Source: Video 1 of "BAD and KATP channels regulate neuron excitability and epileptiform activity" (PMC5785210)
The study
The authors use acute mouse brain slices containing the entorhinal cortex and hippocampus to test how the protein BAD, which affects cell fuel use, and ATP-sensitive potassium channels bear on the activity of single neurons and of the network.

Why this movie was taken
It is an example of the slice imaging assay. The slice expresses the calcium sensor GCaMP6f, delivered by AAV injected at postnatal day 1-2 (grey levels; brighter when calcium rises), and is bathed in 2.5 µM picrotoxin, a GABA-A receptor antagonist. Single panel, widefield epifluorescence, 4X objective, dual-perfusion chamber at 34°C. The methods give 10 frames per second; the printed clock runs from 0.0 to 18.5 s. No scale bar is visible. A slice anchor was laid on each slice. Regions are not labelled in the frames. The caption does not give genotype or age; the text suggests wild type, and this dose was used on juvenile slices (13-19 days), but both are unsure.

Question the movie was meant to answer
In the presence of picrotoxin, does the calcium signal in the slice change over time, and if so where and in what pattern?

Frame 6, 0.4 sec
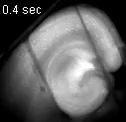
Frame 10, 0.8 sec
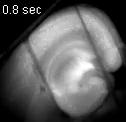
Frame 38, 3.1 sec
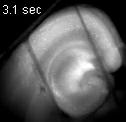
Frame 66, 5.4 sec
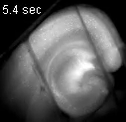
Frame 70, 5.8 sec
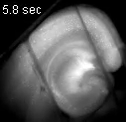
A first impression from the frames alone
The afterglow at the CA3-CA1 border strengthens between the first and second hippocampal bursts, before the cortex discharges. Seen: after burst 1 (peak 0.5 s) the border patch has already faded by 0.8-1.0 s. After burst 2 it stays a near-white strip at 6.3-6.8 s and is still bright at 7.3-7.9 s, while CA3 beside it has dimmed. The strengthened hold repeats after bursts 3 and 4, although burst 4 shows a smaller CA3 rise. The hold therefore does not scale with the CA3 burst, and it strengthened before the cortical event at 7.1-7.2 s, so that event did not cause it. Inference: a local group of cells may have gained an after-discharge through potassium buildup, a plateau current, facilitation or loss of remaining inhibition. CA2 is attractive because its calcium handling is known to differ from that of its neighbours. Alternatives are calcium or sensor carry-over from burst 1, saturation, or denser sensor expression. The plateau in this patch is already in the notes; its burst-to-burst strengthening and its timing are what deserve a second look.

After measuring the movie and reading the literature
Hippocampal calcium afterglow barely grows, then shrinks
In one drugged mouse brain slice, a small strip of the hippocampus and a second spot near the dentate gyrus stay bright for seconds after each of four network bursts; the strip's glow is at most slightly larger after the second burst and smaller after the third and fourth, and much of its seeming growth is glow left over from the burst before.

When inhibition is partly blocked, the hippocampal half of this slice fires four synchronous bursts 5-6 s apart. The file is 10 Hz data padded with duplicates, so I worked on 186 real frames. Mid CA3 flashes and loses most of its signal in half a second. Two places do not: a narrow strip of the pyramidal layer beside the anchor thread, and a spot in the dentate hilus. Both stay bright for seconds in 4 of 4 bursts. That part is seen, in one slice.

The reader says the strip's afterglow strengthens between bursts 1 and 2 and stays strengthened. The test went against the second half. From the level just before each burst, the hold in never-clipped pixels is 45, 50, 38 and 30 grey: larger in 1 of 3 later bursts, then below burst 1. The look of lasting gain is a pedestal, because the strip has not recovered from one burst when the next arrives: 135 before burst 1, 151 before burst 2, about 160 later. Burst 1 had not faded early either; it sits on a shelf.

The gain at burst 2 is itself fragile. It is 6-15% depending on which burst defines the unclipped mask, and a realistic sensor curve with a raised zero level removes or reverses it. In its favour, removing the earlier tail raises it to 18%, and the strip briefly re-brightens 0.6 s into burst 2 while CA3 falls, the largest such rise in 153 frames. That happened in 1 of 4 bursts, and the hilus did not join in.

The reader is right that the cortex did not cause the change, since it stays flat until 7.2 s. The argument that the hold ignores the size of the CA3 burst holds for burst 2 only: strip hold over CA3 peak is 0.61, 0.82, 0.62, 0.55, and in the hilus the same ratio is flat.

My reading is inference: a fast CA3 burst plus slow calcium in two places that clears only partly between bursts. Whether the slow part is firing or slow calcium removal is untested, and so is whether the strip is CA2 or distal CA3.

The paper counts event time in five regions, its CA3 box misses the strip, and none of its imaging figures shows a single-burst decay there. The nearest known result opened is CA3-driven burst input to hilar mossy cells under disinhibition. What is left as new is a seconds-long hold at two places in one slice, of low interest without recordings.

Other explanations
1. Lasting local gain of after-discharge (reader's idea: potassium, plateau current, facilitation, loss of inhibition): about 7%. For: bigger hold at burst 2, before the cortical event. Against: bursts 3 and 4 fall below burst 1 in unclipped pixels.
2. One-off extra discharge at burst 2 only: about 20%. For: the re-brightening, rank 1 of 153, localized to the strip while CA3 falls. Against: 1 of 4 bursts; absent in the hilus (-0.8, rank 51); strip-hilus detrended correlations 0.10, 0.32, 0.07, 0.43 are no better than strip-cortex 0.28, 0.27, -0.14, 0.57.
3. Display clipping or codec alone: about 8%. For: blocky compression, clipping. Against: seen in unclipped pixels; clipping would hide a bigger hold.
The next rivals are about other questions, so they do not add to the above:
4. Hold is only dense expression or slow calcium clearance, with no firing: about 45%. For: smooth decay, tau 2-4 s. Against: shelf at +0.6-0.9 s.
5. Damage or pressure from the anchor thread: about 10%. For: the strip lies beside it. Against: the hilus also holds; a second thread crosses the slice elsewhere, so contact is not ruled out.
6. Strip is CA2 about 25%, distal CA3 about 60%, by position only.

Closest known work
NEAREST, PMC5714709 (opened, passages): in disinhibited juvenile mouse slices CA3 drives compound EPSC bursts of hundreds of ms in hilar mossy cells. Same: CA3-led excitation of the hilus outlasting a spike volley. Differs: electrical, shorter, no CA3-border strip. Left as new: only a seconds-long calcium hold at two places, 4 of 4 bursts in one slice.
PMC6478939 (opened): rat CA3 cells, complex-burst propensity rises from CA3c to CA3a. Differs: single cells, ms scale.
PMC13370894 (opened): mouse CA3 bursts in 100 uM picrotoxin; states bursts likely start in CA3a/b. No imaging of a hold in retrieved passages.
PMC4596021 (opened): lasting rise of CA3-to-CA2 drive needs GABA transmission and is absent under blockers; here block is only partial.
PMC7069380 (opened): GCaMP6s in mouse hippocampal-entorhinal slices, eEF2K inhibitor, synchrony from CA3 near the hilus. Differs: drug and measure; no hold in retrieved passages.
PMC12753364 (opened): review, CA2 safeguards immature early in life. PMC5940759 (opened): human sclerotic tissue, CA2 shows no seizure-like events. Context only.
None found, in an open-access title/abstract search, describing this strip hold or its change between bursts.

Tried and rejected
Rejected claims: 'strengthened hold repeats after bursts 3 and 4' (false once the pre-burst level is removed); 'faded by 0.8-1.0 s after burst 1' (shelf); strip as the only holding site (hilus); 'the hold does not scale with CA3' (true of burst 2 only in the strip; not true in the hilus).
Dropped from my own first draft: that the hilar hold is uncoupled from the burst. Its ratio to its own peak rises, but its ratio to CA3 peak is flat, and its own peak may contain scattered CA3 light. Also dropped: that gain-curve tests clear the burst 2 gain. Plain gamma does, a Hill sensor with raised zero level does not. The shortening half-times (2.4, 1.8, 1.4 s) are biased because the pre-burst level is itself still falling, so they are not used as evidence.
Tried and negative: strip-hilus shared fluctuations. Script error in a check, rerun in a check. Duplicates and sample drift do not make the result. Onset order of strip and CA3 is not resolved at 10 Hz.

